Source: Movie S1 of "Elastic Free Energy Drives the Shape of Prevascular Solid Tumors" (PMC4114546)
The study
The authors embed human colon adenocarcinoma cells (LS174T), as single cells or as spheroids made beforehand in hanging drops, in agarose hydrogels of different stiffness. The gel is biochemically inert to cell attachment, so the tumor and the gel interact mechanically. They follow tumor size and shape and compare them with computer models.

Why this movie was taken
It belongs to the set in which individually embedded tumors were followed over time. One tumor is filmed, apparently LS174T and from a pre-made spheroid; the caption gives neither the cell line nor the agarose concentration. Images appear to be phase contrast, the paper's method for monitoring tumors, with no fluorescent marker. Each shows a two-dimensional projection of the tumor. Single panel; the black border in some frames is padding, not sample. The printed clock runs from 3 to 52 days in 15 frames; imaging was generally every 48 h, but frame intervals may be uneven, so read the clock. Scale bar 500 µm.

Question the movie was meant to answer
How do the size and projected outline of a single embedded tumor behave over time, and when do any changes appear?

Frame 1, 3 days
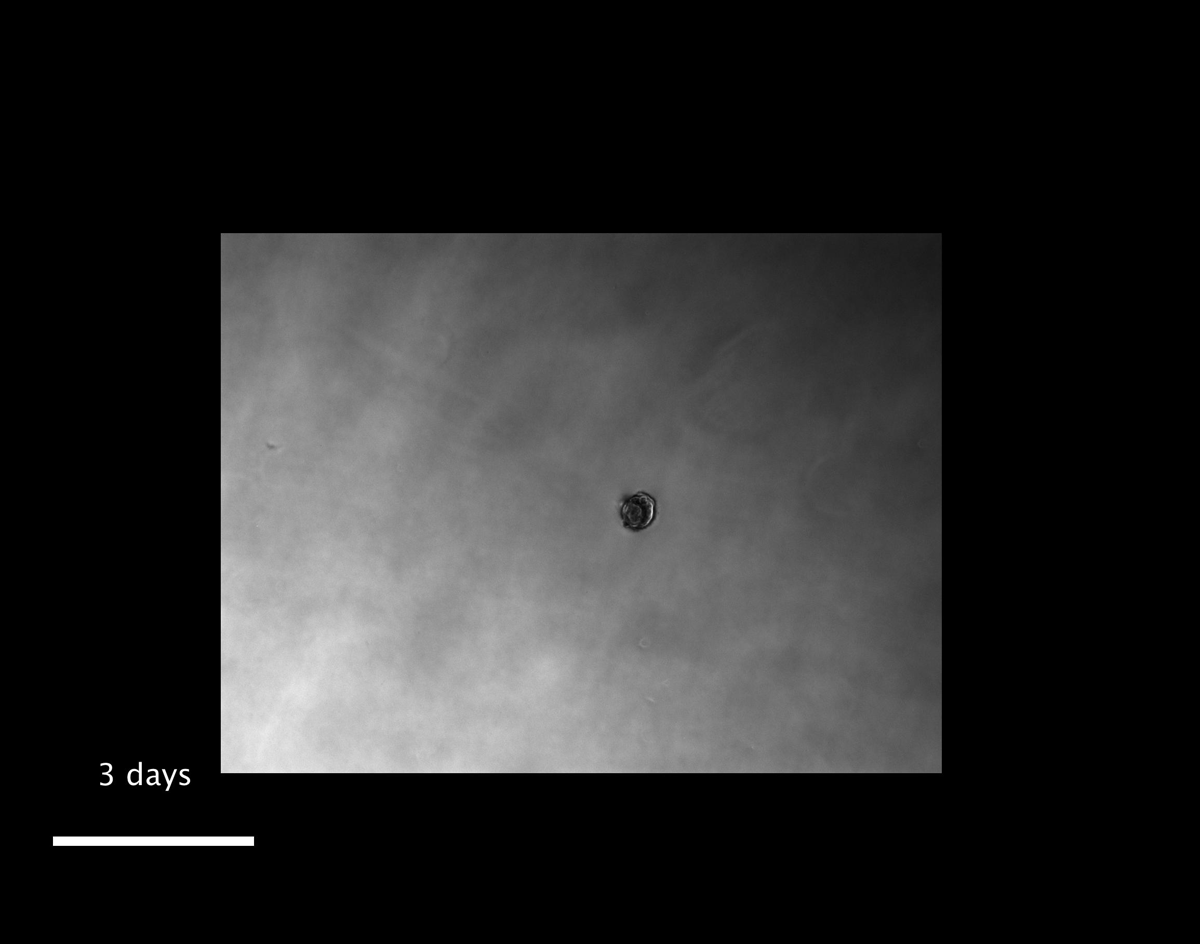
The system is a small cluster of colon carcinoma cells, probably LS174T, sealed inside agarose. Carcinoma cells of this kind hold to one another through cadherin-based junctions, and tension at the cluster's surface tends to round it up. Agarose offers them no adhesive ligands, so the cells cannot readily grip it and crawl away, and its mesh is far too fine for a cell to pass. Nutrients and oxygen still diffuse through. To grow, the tumor must therefore push the gel aside, storing elastic stress that presses back on it. In other work such compression slows proliferation or increases death, and it can also influence a tumor's shape. The experiment asks how size and outline develop when growth has to deform its surroundings.

At 3 days the tumor is compact and nearly round, roughly 90–100 µm across, which suggests something on the order of a hundred cells, depending on how tightly they pack. Its rim is slightly bumpy where individual cells bulge, and no cells have spread into the surrounding gel. At this radius oxygen should still reach the center, so the dark, textured interior probably reflects light scattered by stacked cells rather than necrosis. One projection cannot show its depth, and growth cannot be judged from a single time point.

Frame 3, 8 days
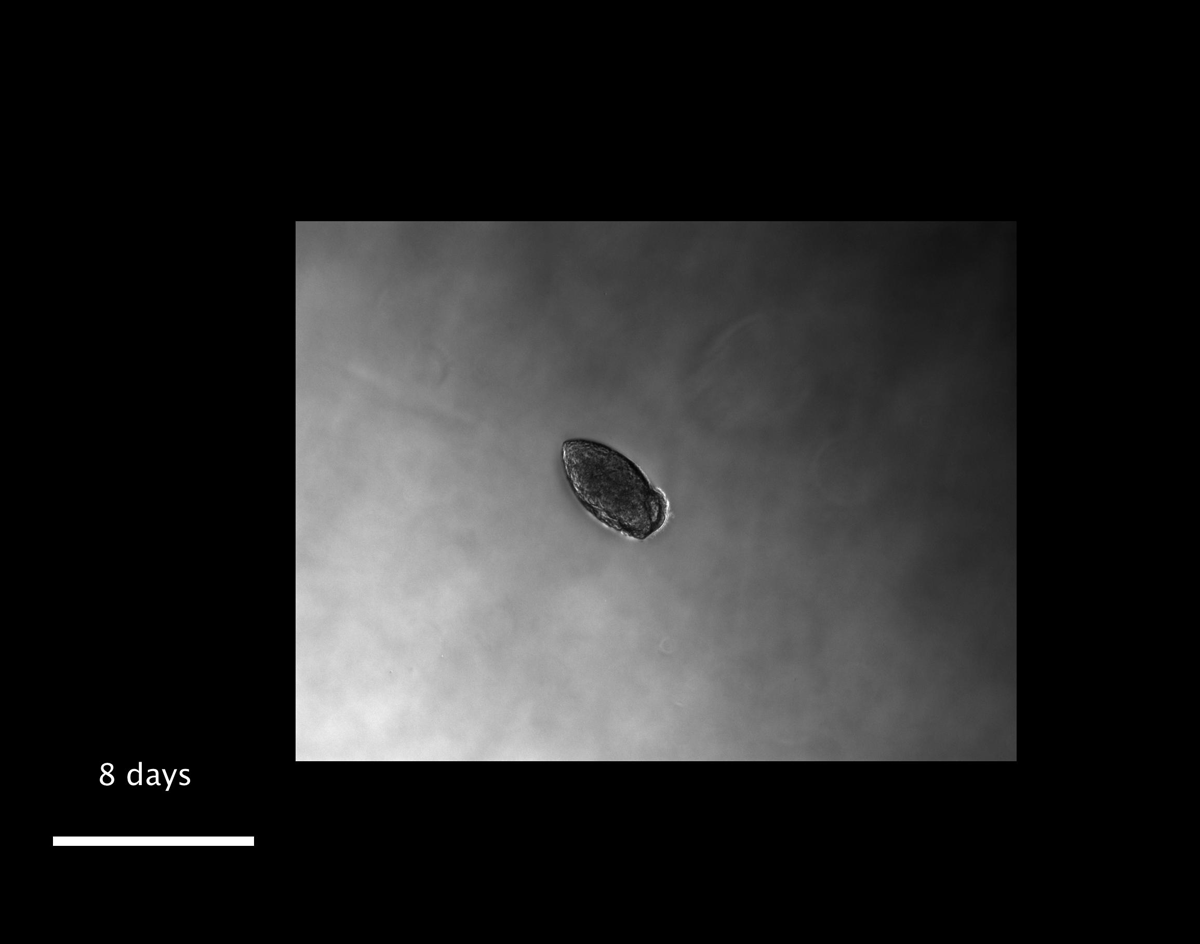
The tumor has grown strongly and stopped growing equally in all directions. At 4 days it is about 125 × 110 µm and still roughly round, but already in two parts: a rounded mass with a crescent-shaped lobe folded against it behind a cleft. By 8 days it is about 310 µm long and 155 µm wide. Projected area is then roughly five times that at 3 days, which implies sustained net proliferation against the gel, and most of that gain falls after day 4.

The lobe is still there, capping the blunt, bumpy end close to the original site. The main mass has pushed out from beside it toward a single pointed tip, so growth is one-sided. No cells have scattered, so the tumor advances as a cohesive whole.

Surface tension no longer dominates its shape. Probably the gel opened on one side of the cluster and cells fill that space; uneven proliferation could contribute. In agarose elsewhere, growing spheroids can crack the gel in a plane and flatten within the crack (PMC2645686). This projection cannot distinguish a spindle from a flattened disc seen edge-on.

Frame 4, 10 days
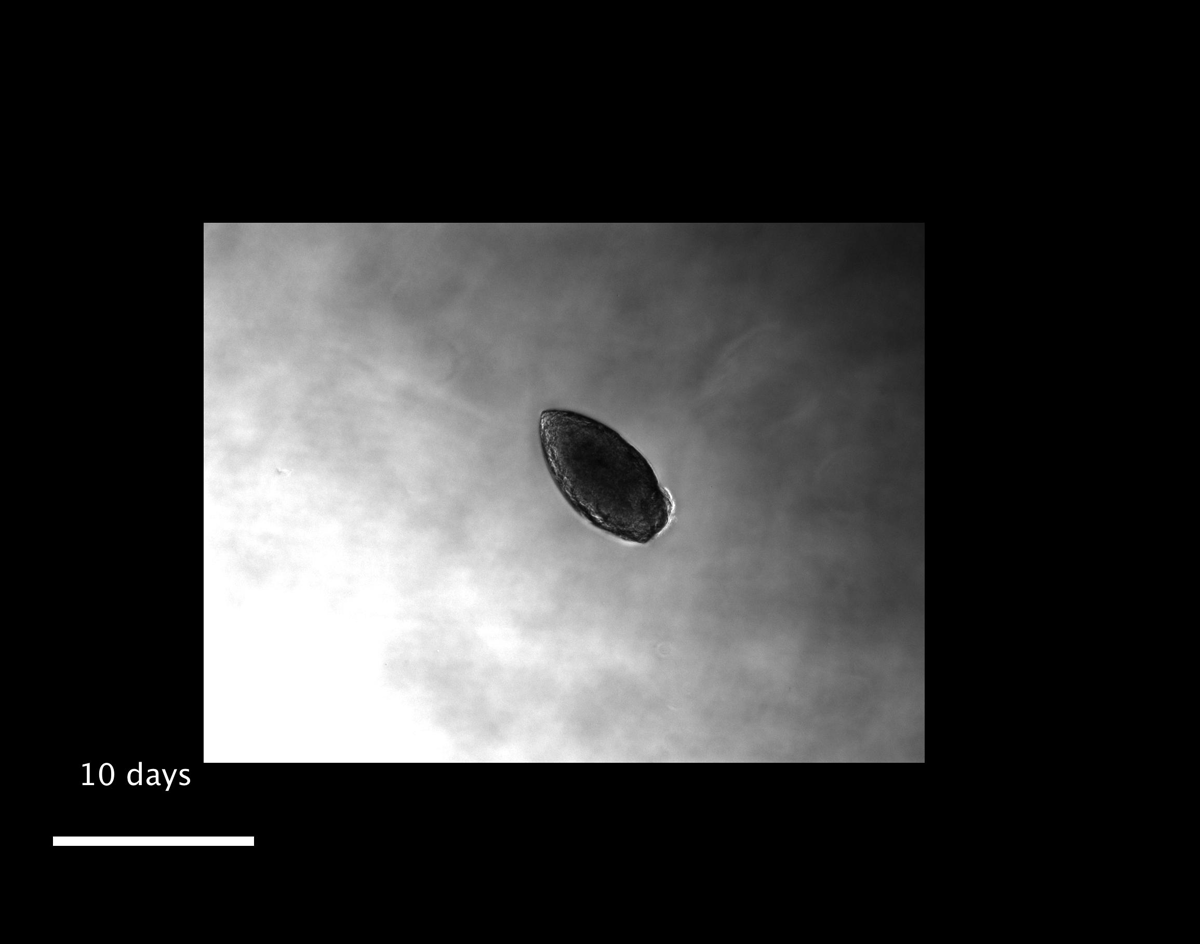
The tumor keeps proliferating against the gel and enlarges without becoming noticeably more elongated. In two days it grows from about 310 × 155 µm to 420 × 215 µm. Projected area rises nearly twofold, while length remains about twice width. This weakens the idea of a continually narrowing spindle: the elongated outline is now being scaled up.

Against the faint gel marks, the pointed tip advances roughly 100 µm and the blunt end barely moves, so the one-sided advance seen earlier continues. Probably the gel is yielding or cracking ahead of the tip while the tumor also pushes its flanks outward. Directional differences in proliferation remain possible, since dividing cells cannot be identified here.

Both flanks are smooth, and the old lobe still caps the blunt end behind a notch but is merging with the main mass, so the tumor expands as one cohesive body. Its center has darkened even relative to the brighter gel around it, which fits a deeper stack of cells along the line of sight; hypoxia or necrosis cannot be read from that.

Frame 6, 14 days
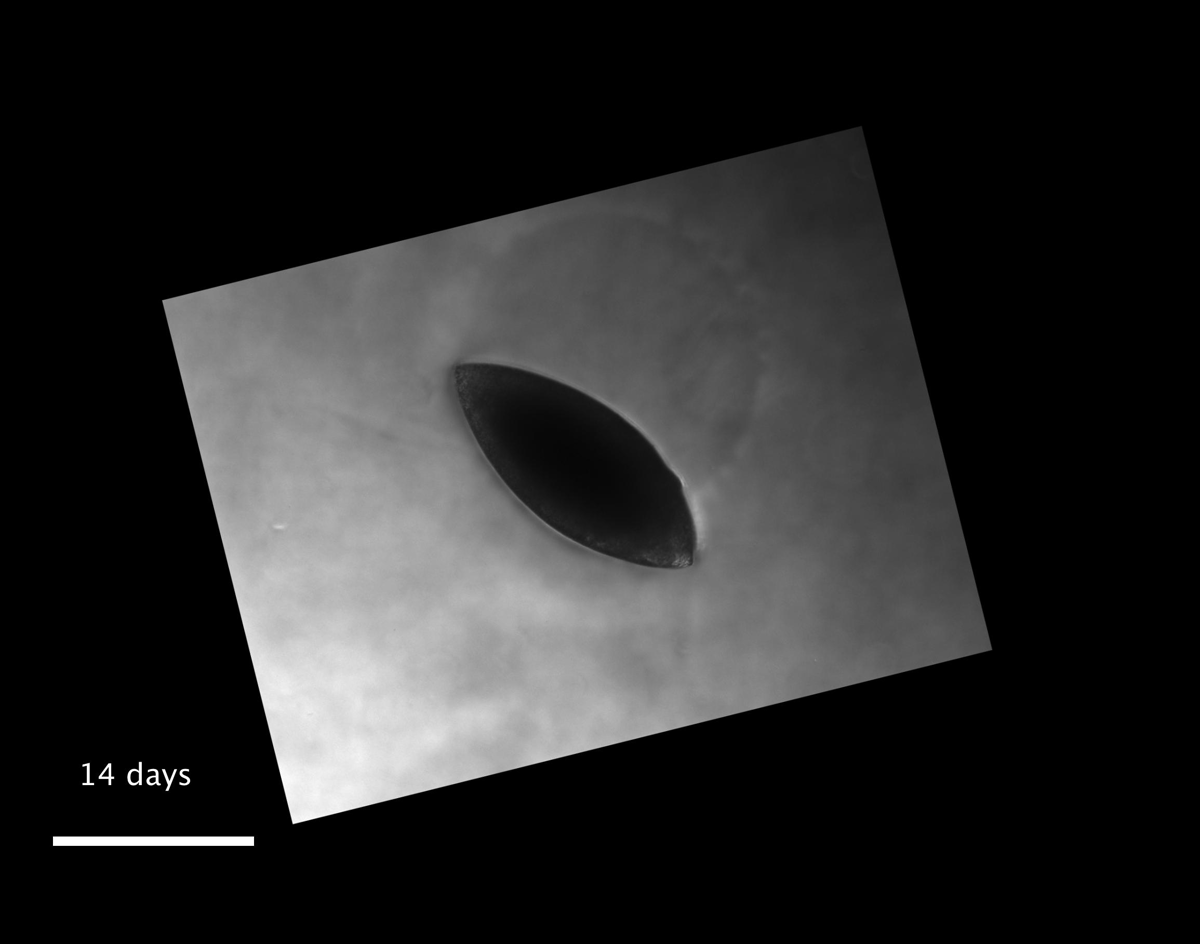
The tumor keeps proliferating against the gel, and its blunt end has sharpened into a second tip, making a lens. Length rises from about 420 µm to 620 µm at 12 days and 775 µm now, while width goes from 215 to about 325 µm. Projected area grows roughly 2.5-fold, with the larger relative gain in the first two days. Length is now about 2.4 times width, so the outline no longer simply scales up.

The old lobe at the blunt end has been absorbed; a small step on one flank marks where it joined. Judged against marks on both sides in the gel, the original tip advances about 250 µm and the new one about 115 µm, so growth is still uneven but no longer one-sided.

Two sharp ends fit cells filling a planar gel split that opens at its edges, as seen around some spheroids in agarose (PMC2645686). A flattened body can also store less elastic energy than a sphere, so a split is not proved. A large faint ring in the gel beside one flank is new, but may be an out-of-focus object.

No cells detach, so cohesion persists. Cells at the center, now some 160 µm from the flanks, may be short of oxygen, but darkness alone cannot show that.

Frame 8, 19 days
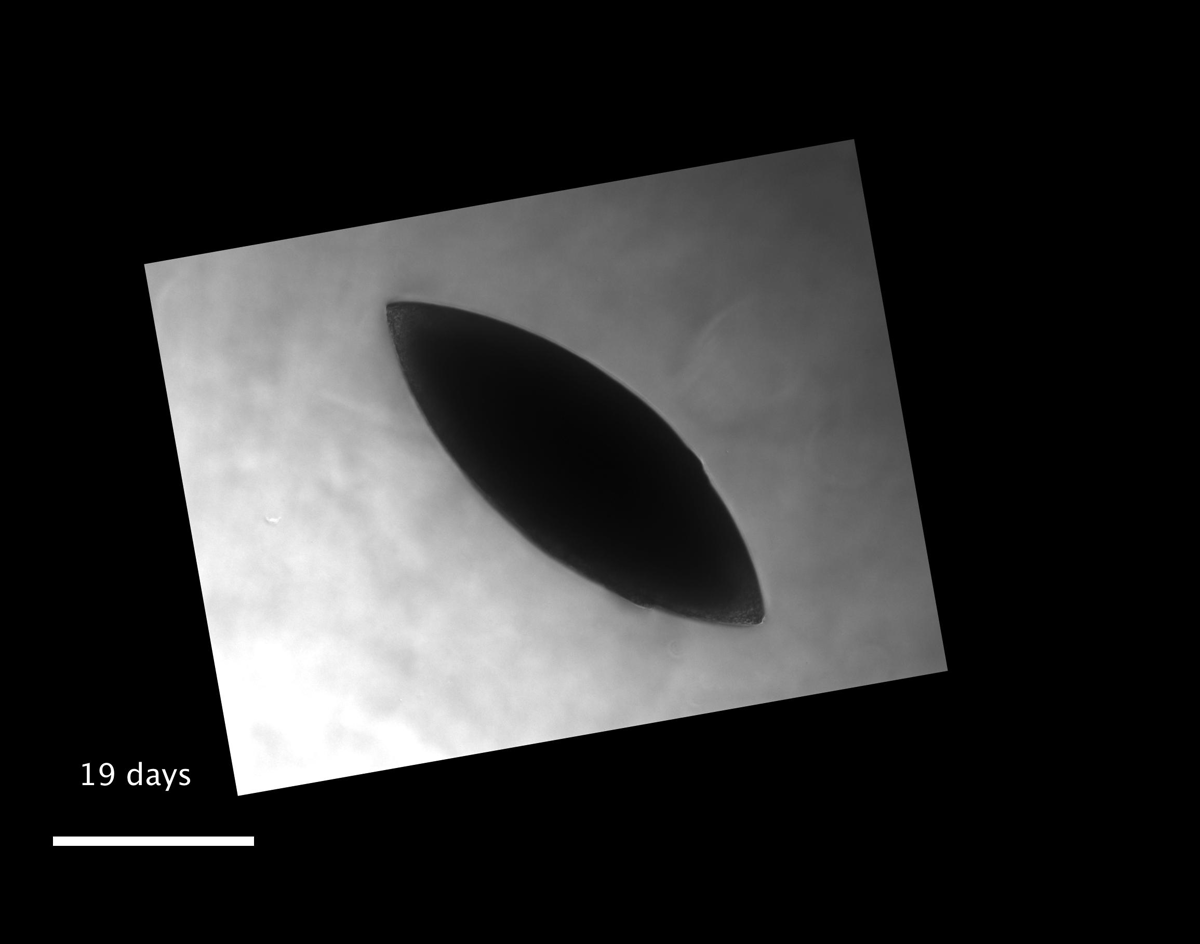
The tumor keeps proliferating while pushing two tips through the gel, now lengthening equally at both ends. It goes from about 775 × 325 µm to 1040 × 400 µm at 17 days and 1230 × 450 µm now. Length-to-width rises from about 2.4 to 2.6 by 17 days and 2.7 now. Projected area more than doubles, a slower relative rise than before, though volume growth is unknown.

The small step in one flank works as a landmark: it moves outward with the flank, while each tip ends up over 200 µm farther from it. Uniform stretching would have lengthened the longer side about three times as much, so new length is probably added near both tips, as expected if cells fill a lengthening gel split while the flanks pry it open. Against gel marks the tips also advance about 220 and 240 µm, so the earlier one-sided advance has evened out. The large ring beside the flank, still present at 17 days, is gone; the faint mark that remains there predates it, which weakens a crack-margin reading of the ring.

Cohesion persists. Central cells, about 220 µm from the flanks, lie at depths where other spheroids often become hypoxic.

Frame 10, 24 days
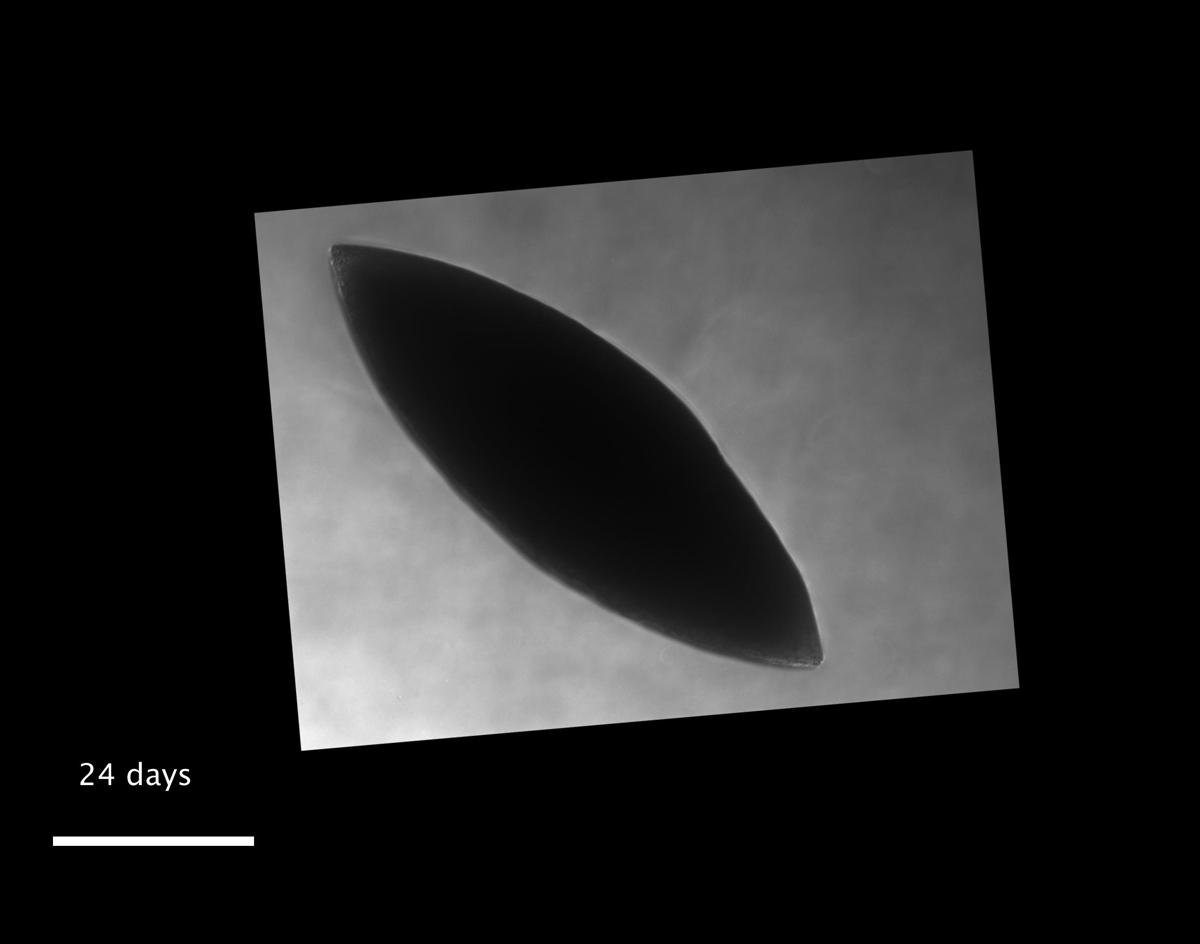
The tumor still proliferates against the gel, but its relative growth is slowing. It goes from about 1230 × 450 µm to 1480 × 525 µm at 22 days and 1610 × 560 µm now. Projected area rises about 1.6-fold in five days, compared with more than twofold in the previous five. Length-to-width creeps up to roughly 2.9, so tip advance still slightly outpaces flank expansion. Accumulated gel stress and fewer cycling cells in a poorly supplied core could both contribute; the outline cannot separate them.

The flank step has softened into a low shoulder with a broad, very shallow concavity beyond it. Perhaps the gel there restrains the tumor locally, or cells on either side expand more. Both tips move roughly 170–200 µm farther from the shoulder, although one side began more than twice as long as the other. Uniform stretching would have given about 260 and 120 µm, so new length is probably still being added near the two tips, within the limits of a soft landmark.

The tips remain lighter than the body, consistent with thin edges of a lens. No cells visibly detach, so cohesion persists.

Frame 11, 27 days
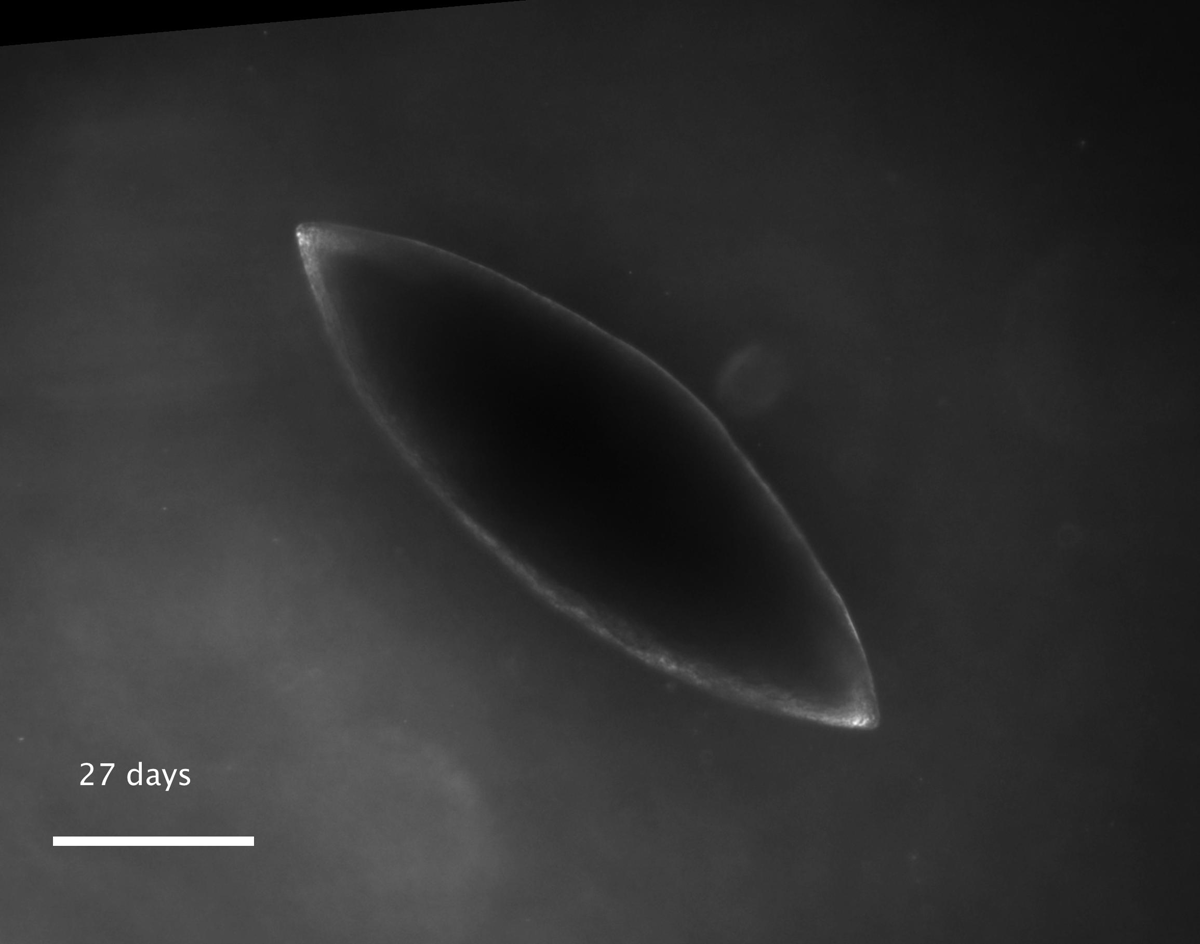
The tumor is still proliferating against the gel, and it is pushing its tips forward faster than it spreads its flanks. In three days it grows from about 1600 × 550 µm to 1900 × 610 µm. Length-to-width rises from roughly 2.9 to 3.1, and projected area increases about 1.3-fold. That daily relative rise is similar to the previous interval, so the slowing I described has not clearly continued.

Measured from the shallow flank concavity, the nearer tip gains about 200 µm and the farther one about 100 µm. If that soft landmark is reliable, this argues against uniform stretching and again favors new length being added near the tips. Probably the sharp edges concentrate stress, so the gel splits there and cells fill the opening.

The smooth edge shows cohesion persists. The newly bright rim coincides with altered illumination, so it cannot by itself identify a viable shell around a dying core.

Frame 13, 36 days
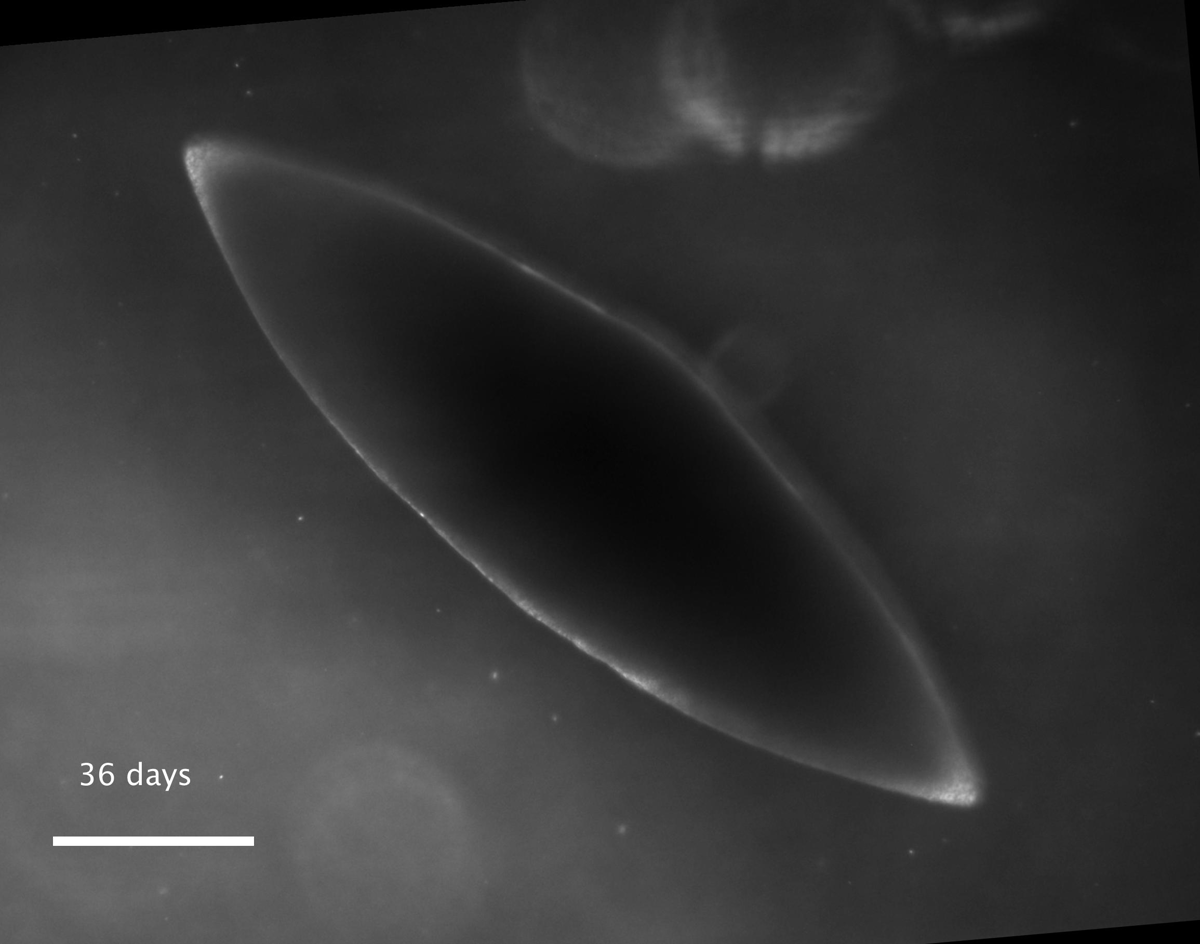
The tumor keeps proliferating against the gel, still putting more growth into its tips than its flanks, but relative expansion is now slowing. It goes from about 1900 × 620 µm to 2210 × 680 µm at 31 days and 2570 × 725 µm now. Length-to-width climbs from roughly 3.1 to 3.5. Projected area rises about 1.6-fold in nine days, or 5% per day against 8–9% before, so the slowing I withdrew at 27 days now looks real.

Length still increases by roughly 70–85 µm per day, near the average since day 10. Such nearly linear advance suggests growth confined to a well-supplied outer layer, or gel splitting that limits the rate; the outline cannot separate these. Against an out-of-focus body in the gel, both tips advance similarly, about 340 µm each.

The flank concavity has largely smoothed out, but the shoulder beside it persists as a blunt bend. It now lies close to mid-length, as expected if comparable lengths are added at each end. The lighter margins grading into a dark center fit a body tapering in thickness, and the unbroken edge shows that cohesion persists.

